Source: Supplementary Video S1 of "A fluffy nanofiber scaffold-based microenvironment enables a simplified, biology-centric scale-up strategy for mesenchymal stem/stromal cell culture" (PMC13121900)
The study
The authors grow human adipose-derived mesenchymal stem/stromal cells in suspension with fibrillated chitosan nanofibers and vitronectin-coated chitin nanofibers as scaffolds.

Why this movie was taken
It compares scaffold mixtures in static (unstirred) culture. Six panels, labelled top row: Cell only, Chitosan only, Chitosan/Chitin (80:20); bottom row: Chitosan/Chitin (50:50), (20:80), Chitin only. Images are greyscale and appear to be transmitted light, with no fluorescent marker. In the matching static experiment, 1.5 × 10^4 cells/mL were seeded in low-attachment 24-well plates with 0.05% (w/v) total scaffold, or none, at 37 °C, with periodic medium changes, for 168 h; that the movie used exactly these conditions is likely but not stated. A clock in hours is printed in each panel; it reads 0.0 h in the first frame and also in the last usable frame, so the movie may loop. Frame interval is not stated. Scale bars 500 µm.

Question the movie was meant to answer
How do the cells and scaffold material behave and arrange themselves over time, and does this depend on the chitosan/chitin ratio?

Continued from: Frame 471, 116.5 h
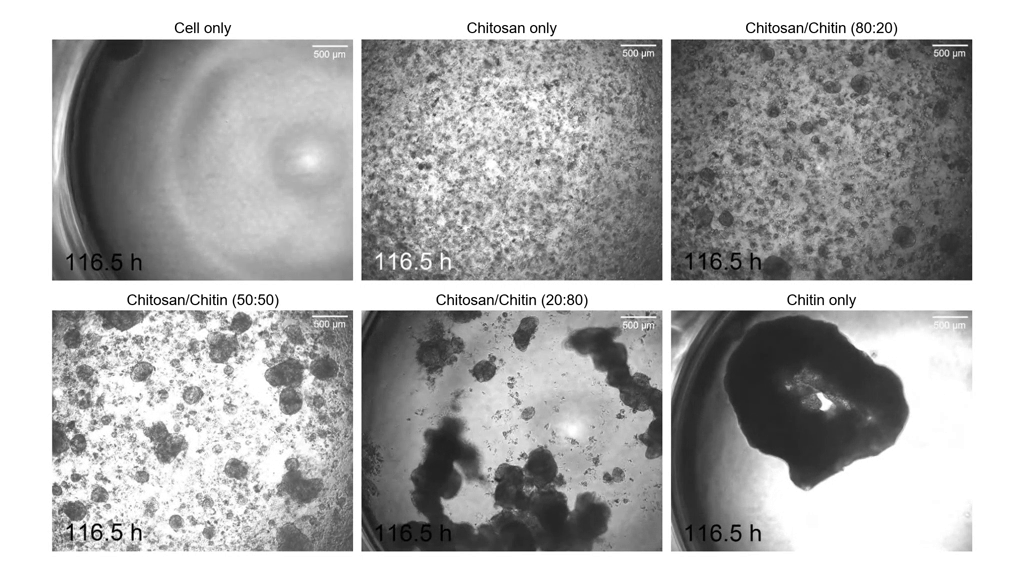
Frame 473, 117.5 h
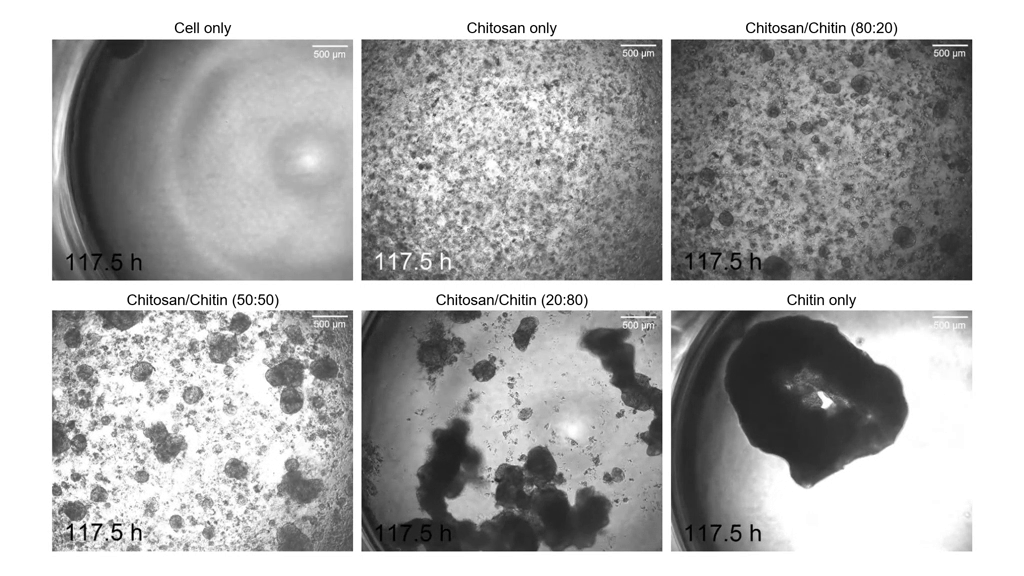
In 20:80, the re-linked chains now behave like flexible strands, held at one end and loose at the other. The blurred upper part of the left chain leans toward the middle of the well, and the free tip of the right chain draws back by roughly 200 µm, while their lower parts, the neighbouring clumps and the floor specks stay put. The field therefore did not move, and the blur supports the idea that these ends have lifted off the floor.

The cause is unclear. Actomyosin contraction along one side could bend or shorten a strand, but both tips move the same way at up to a few micrometres per minute, so a gentle current acting on raised ends is at least as likely. One lower lobe looks slightly rounder, perhaps from local tightening or tilting.

The chitin-alone mat keeps its outline and hole, fitting its slowed compaction. The other wells are essentially unchanged over this hour.

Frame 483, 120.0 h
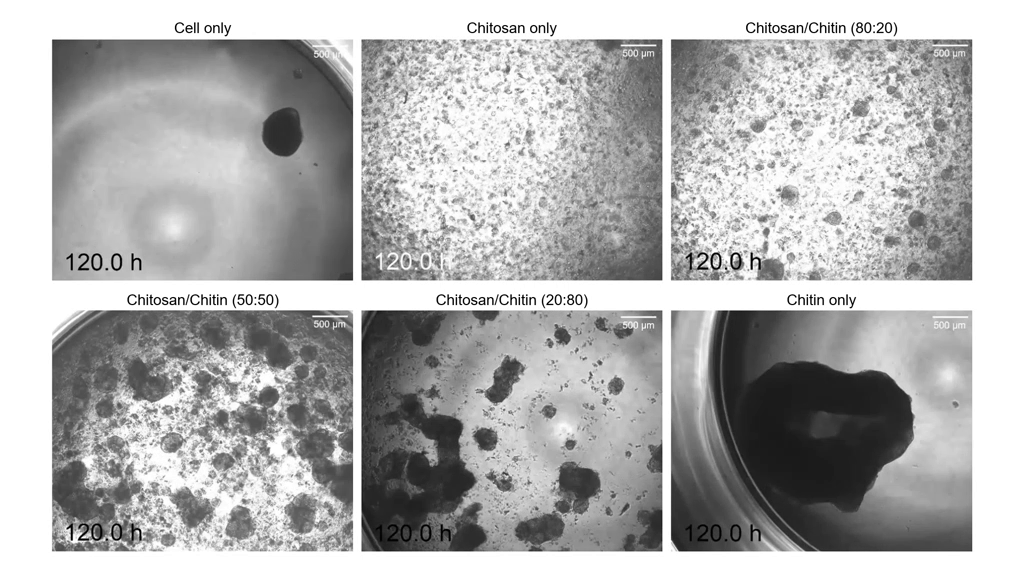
The scaffold bodies have been through a second abrupt disturbance, probably another medium change: every well is rearranged or re-centred between 117.5 and 118.5 h, then stays almost still, while haze, likely condensation, clears by 120.0 h.

The unsupported stromal cells have probably gathered into a far larger aggregate than the 0.25 mm body that drifted past earlier. A smooth, dense body about 0.55 by 0.7 mm lies near the wall of the cell-only well, with few specks around it. It is probably many cells held together mainly by cadherin contacts, on which stromal cells in spheroids rely more than on matrix adhesion (PMC5431137), and rounded by cortical tension, since no fibres are present. Gathering out of view is therefore a better explanation for the missing specks than loss, and compaction itself may not need chitin. Whether it grew by fusion of smaller bodies was not seen.

The chitin-alone mat again survives in one piece, turned or tilted, so its altered hole is not evidence of relaxation. In 20:80, a branched mass and separate clumps are now in view, consistent with weak bridges, though field movement prevents a direct comparison. Discrete clumps persist in 50:50 and 80:20; chitosan alone stays a carpet.

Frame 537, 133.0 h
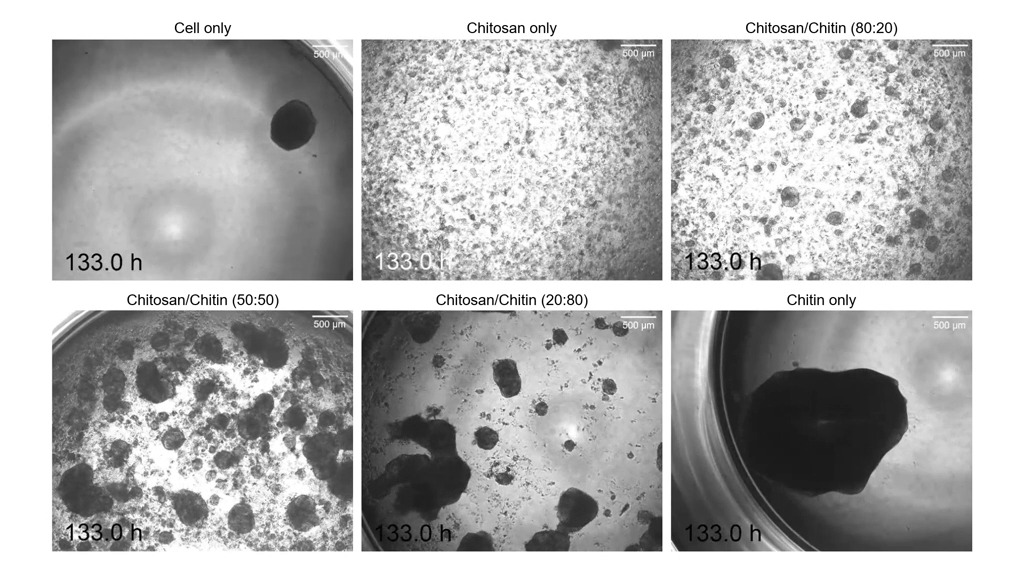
The stromal cells are probably rounding each scaffold body under its own tension, now that the wells lie undisturbed. In chitin alone, the mat's central hole narrows to a slit by about 125 h and is only a faint line by 133 h. Its lower projection is drawn in and its upper edge falls slightly, reducing its height from roughly 1.95 to 1.7 mm, mostly in the first few hours. Contraction therefore continued after the slowing at 116.5 h, so packed fibres had not yet stopped it. Tilting or material overlying the hole could exaggerate the closure.

In 20:80, touching clumps lose the gaps between them, and a knobbly pair becomes one smooth body by 131.5 h, whereas isolated clumps stay apart. Traction thus probably needs contact or bridging fibres. The 50:50 clumps likewise merge and darken; 80:20 tightens slightly, and chitosan alone stays a carpet.

Without scaffold, the presumed cell aggregate becomes rounder while drifting about 170 µm toward the wall. Its narrow axis widens from 0.54 to 0.60 mm and its outline grows by about 15%, so it is rounding, turning or settling flatter, not compacting further.

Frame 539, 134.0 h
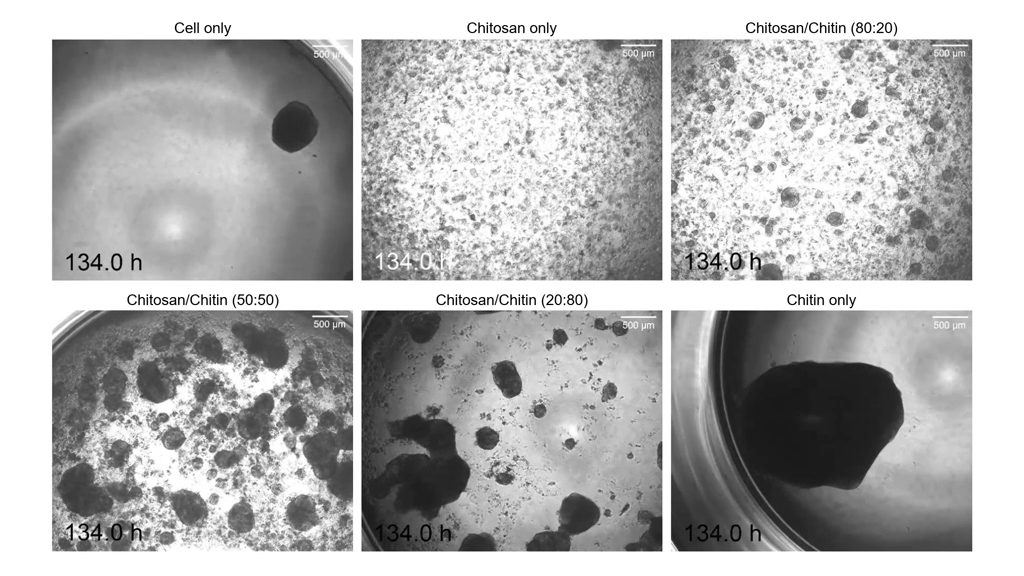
The chitin-alone mat moves bodily by about 0.1 mm during this hour, with no measurable compaction. Its upper edge, lower corner and the faint remnant of its hole all shift by about the same amount and in the same direction, while the wall stays fixed, and its height remains near 1.7 mm. Outline and interior moving together fit a slide or lift of one cohesive, unanchored body, perhaps nudged by a weak current or released from a slight catch on the floor or wall. The upper edge also loses a few tens of micrometres of unevenness, which could be a small tilt or a little further smoothing. A small particle beside its upper margin travels about 300 µm, but it has been drifting along that side for hours, so it is probably free and says nothing about the mat turning.

Without scaffold, the presumed cell aggregate drifts slightly without shrinking. One small 20:80 clump looks longer, probably by turning. The chitosan-only, 80:20 and 50:50 wells are essentially unchanged.

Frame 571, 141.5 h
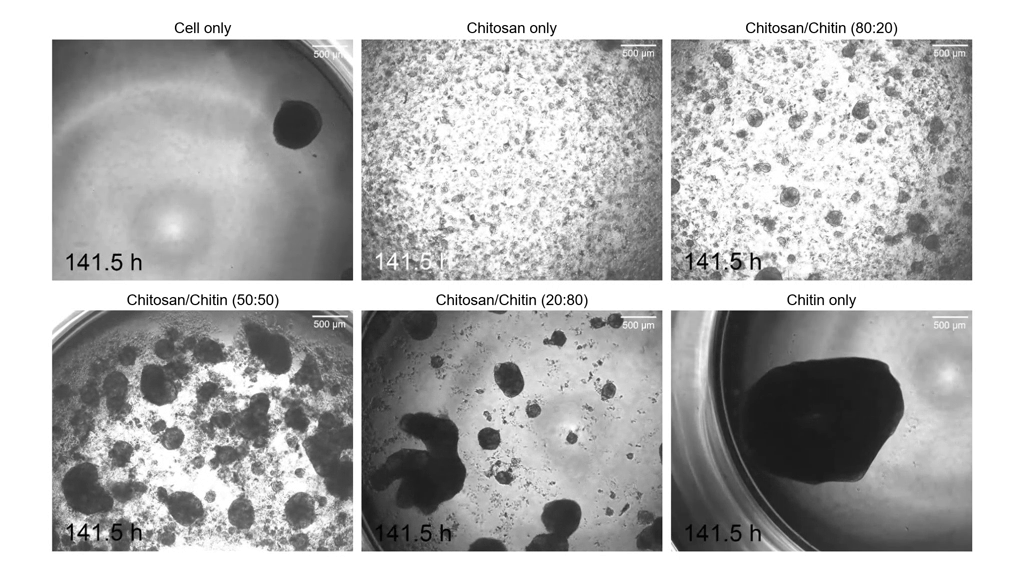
The stromal cells are probably still consolidating scaffold, now by joining small bodies and smoothing them more than by large contraction. In 20:80, a rounded clump at the lower edge is drawn into its neighbour, its far side moving in by roughly 240 µm, mostly between 136 and 140.5 h, and the pair becomes one lobed body while nearby floor specks stay put. A loose tuft beside the branched mass shrinks to a wisp, and a tiny clump links to a neighbour. Movement toward a touching partner fits traction through a shared bridge, although rolling could contribute. The branched mass keeps its cleft, so its arms may be too compact or too far apart to close quickly.

In chitin alone, the angular margin smooths but the mat's height stays near 1.7 mm, suggesting that packed fibres now resist compaction; slight tilting could mask a small change. The 50:50 clumps round and darken modestly, with less change in 80:20, while chitosan alone stays a carpet. Without scaffold, the presumed cell aggregate becomes rounder, consistent with cortical tension or rotation.

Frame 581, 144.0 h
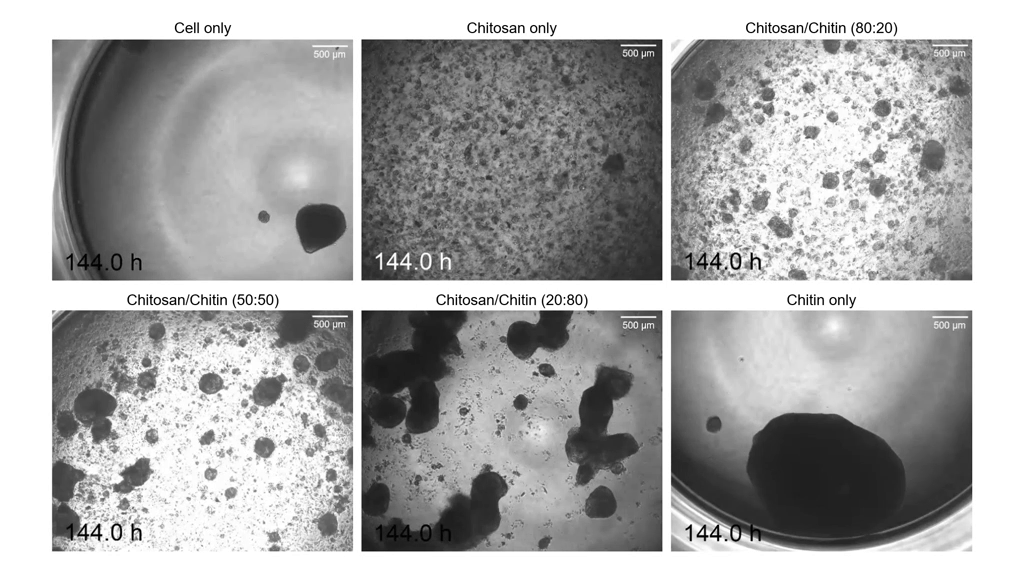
The scaffold bodies and cell aggregates have just been through a third abrupt disturbance, between 141.5 and 142.5 h. It comes about a day after the last, which strengthens the medium-change explanation. The haze then clears, with little rearrangement in the scaffold wells from 143.5 to 144.0 h.

The chitin-alone mat survives again, turned but still about 2.2 mm long. Cells and packed fibres therefore probably hold it together firmly, and no further compaction shows. In 20:80, thick chains and lobes persist with loose tufts at some ends, consistent with incomplete gathering. The 50:50 and 80:20 wells keep discrete clumps; differences in number probably reflect a new field. Chitosan alone shows one irregular clump, about 250–300 µm wide, so "carpet only" was too absolute, though its cell content is unknown.

Without scaffold, the presumed main aggregate stays about 0.7 mm across, with a smaller round body nearby. Another near the wall changes position by 143.5 h, so cells may form several unanchored aggregates of uneven size.

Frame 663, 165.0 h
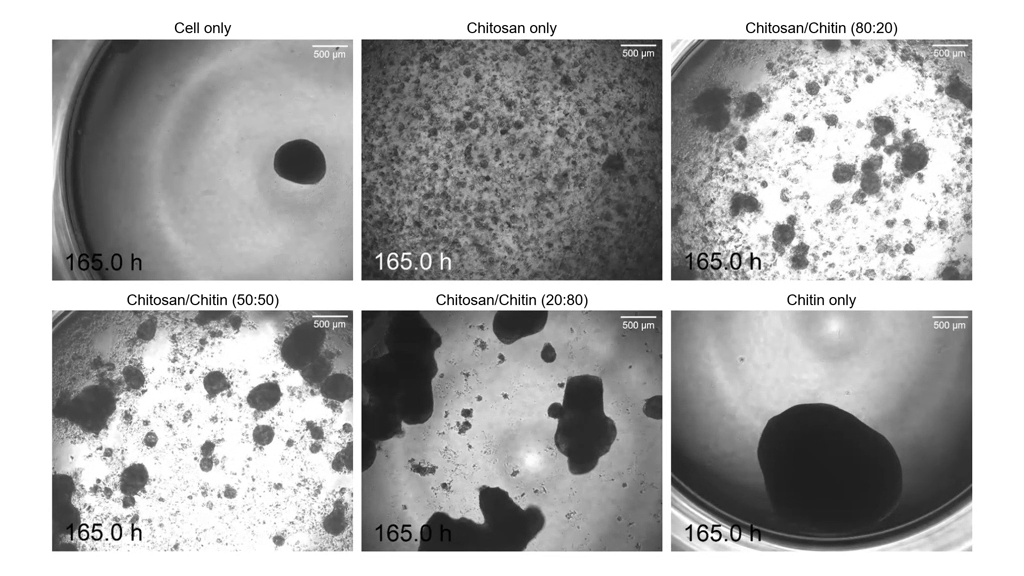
The stromal cells are probably now working at a wider reach, drawing in separate bodies as well as smoothing those that touch. In 20:80, a lone clump joins the branched mass by 147.5 h and is progressively absorbed as the mass fills its recesses. A second clump, about 190 µm wide, stays put until 157 h, creeps about 100 µm toward the mass, then covers the last 320 µm abruptly between 160.5 and 161.5 h and docks. A sparse line of specks lies across that gap beforehand and is swept up with it, while the floor specks and clumps around them hardly move. That fits a tether of fibres or cell processes under tension that finally gave way at one end or freed the clump from the floor; a local current is less likely. Stray specks elsewhere gather into tufts.

In 80:20, clumps crowd together mainly after 158 h and the carpet thins; 50:50 shows milder merging. Chitosan alone coarsens slightly into small grains without forming comparable clumps. The chitin-alone mat narrows by about 10% and rounds further, so slow compaction or tilting continues.

Without scaffold, the presumed aggregate becomes smoother and drifts about 1 mm, while its small neighbour moves away and leaves view. This fits unanchored bodies lacking a bridge to pull on.

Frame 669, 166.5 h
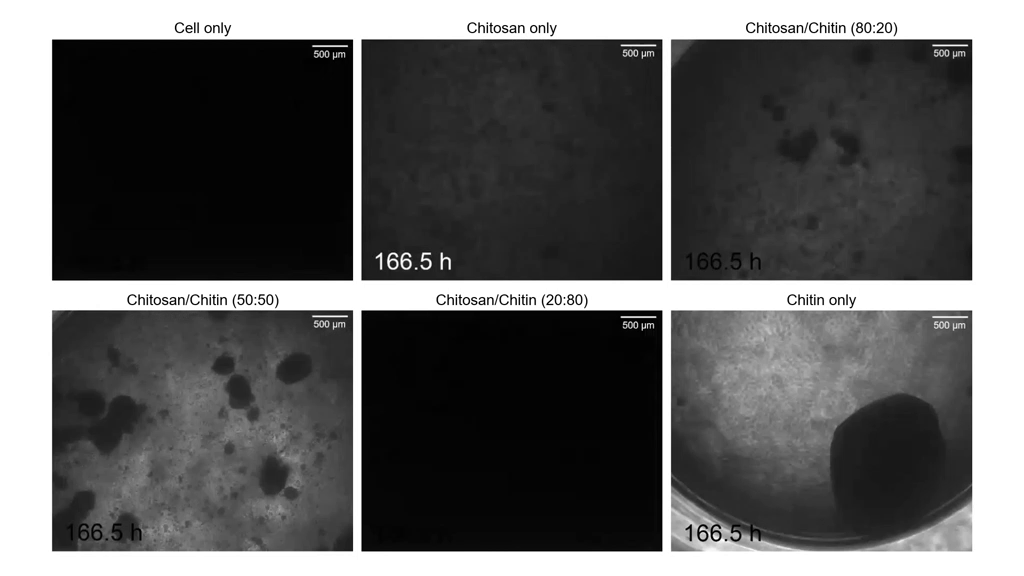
The scaffold bodies stay essentially still from 165.0 to 166.0 h. The culture is then handled again, about a day after the last disturbance. This near-daily rhythm strengthens the medium-change explanation, and the dropout at 67.5 h may belong to the same series.

In chitin alone, the mat again survives as one smooth, dense body after being displaced along the well wall. It looks about 1.5 mm wide instead of 2.0 mm, but so abrupt a change with displacement points to turning, not a burst of contraction. Its cohesion fits a body held together by cells and packed fibres without firm attachment to the floor.

In 50:50, several compact clumps remain intact through the haze, so their binding probably also withstands fluid forces. A few clumps show in 80:20, while chitosan alone is too obscured to judge. The cell-only and 20:80 wells are black, which is an imaging loss and says nothing about whether their aggregates survived.

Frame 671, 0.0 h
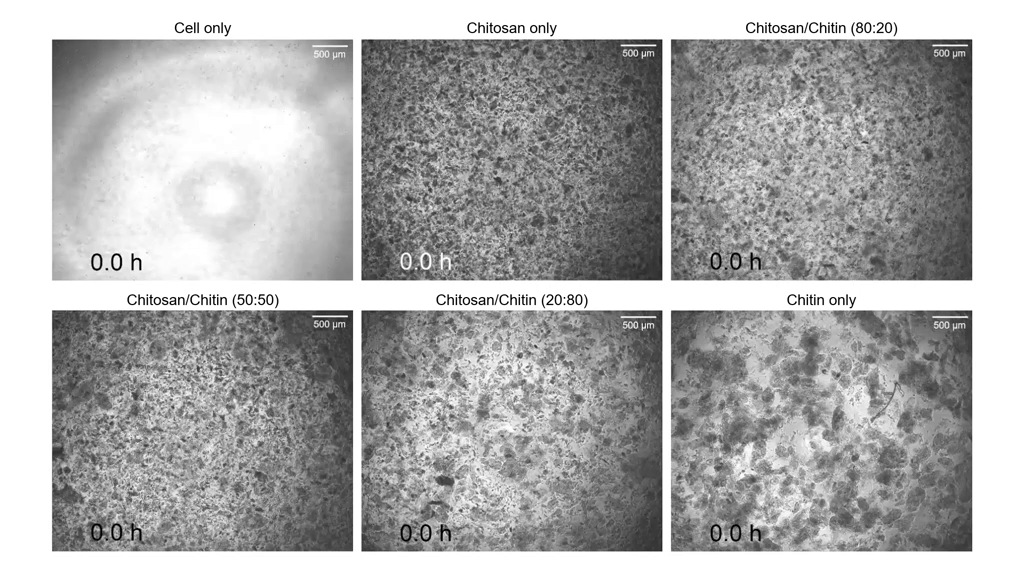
The cells and scaffold did not disperse: the clock has returned to 0.0 h and the movie has restarted. Chitin alone shows its original loose flocs and the long fibre not yet hooked, so this is the seeding-day state again, not relaxation or disassembly.

Set beside the end state, the return does show the net outcome. Over about a week, the stromal cells probably gathered separate chitin flocs into one smooth, dense body. With 50:50, they turned a near-continuous carpet into discrete compact clumps, and with 80:20 into fewer, looser ones. The order fits traction through integrins on vitronectin, increasing with chitin share. However, the chitin-rich material was already coarser and more open at the start, so easier movement of flocs remains a rival explanation, and without cell-free wells the cells' contribution is inferred. The final black 20:80 and cell-only wells cannot be compared.

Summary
Adipose-derived stromal cells need anchorage. Here they probably gripped vitronectin on chitin through integrins, pulled with actomyosin and drew loose fibres into compact bodies; neither single cells in the scaffold nor molecules are resolved. At 0.0 h, chitosan-rich material formed fine carpets and chitin alone formed loose flocs. By 24 h flocs were merging in chitin alone and, less strongly, in 20:80. By 66 h the chitin network was a mat with a thick, retracting rim, and 50:50 was beginning to gather. Distinct clumps stood out in 50:50, and a few in 80:20, by 89 h. Abrupt disturbances at about 95, 118, 142 and 166 h were probably medium changes; the chitin mat survived each in one piece. Its central hole was a slit by about 125 h and a faint line by 133 h, and the body kept rounding. The 20:80 masses separated around 95 h, then re-linked and absorbed neighbours until 165 h. Chitosan alone stayed largely a carpet, coarsening slightly late on. Without scaffold, small bodies drifted toward the wall at 66–68 h, a round body of 0.25 mm passed at 97–102 h, and one of 0.55–0.7 mm, probably a cell aggregate, was in view from about 118.5 h. The final 0.0 h frame is a restart.

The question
Partly answered. Scaffold arrangement clearly differed with composition: more chitin gave earlier, larger-scale gathering. At 66 h chitin alone had a retracting mat, 20:80 had islands, 50:50 only faint patches, and the other two were still carpets. At 96 h and 134 h chitin alone was one body, 20:80 had lobed masses and clumps, 50:50 had many compact clumps, 80:20 had smaller ones and chitosan alone had almost none. What the cells did cannot be read here, because they cannot be distinguished from fibres. A companion movie of the same study with labelled live cells shows them spreading into networks over chitin flocs by 15–24 h but staying round among chitosan, which supports attachment to chitin without measuring force. Texture already differed at 0.0 h, vitronectin rises with chitin, there are no cell-free wells, each mixture is shown once, and fields move. Compaction does not measure cell number or viability.

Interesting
First, the chitin mat retracted from its edges while interior gaps persisted, then closed its hole (96–133 h). This could mean balanced internal tension with little floor anchorage. I am fairly confident of the compaction, moderately that cells drove it. Blebbistatin, integrin-blocking antibodies, uncoated chitin and cell-free wells would test this. Live/dead-stained sections would show whether cells in so dense a body survive.

Second, 50:50 responded only after a delay, from about 45–66 h, and 80:20 later and more weakly. Cells may need enough adhesive sites, or enough cells, to link fibres across a carpet. Confidence is low to moderate. Varying cell density and vitronectin separately, with fibre size matched, would separate these.

Third, a 20:80 clump stayed put until 157 h, crept about 100 µm, then covered 320 µm within the hour before 161.5 h and docked, sweeping up a line of specks that had spanned the gap while its surroundings hardly moved. A tether under tension may have released it or pulled it in; a local current is less likely. Confidence is low to moderate. Imaging labelled actin and fibres, tracking beads for flow and cutting suspected bridges would decide.

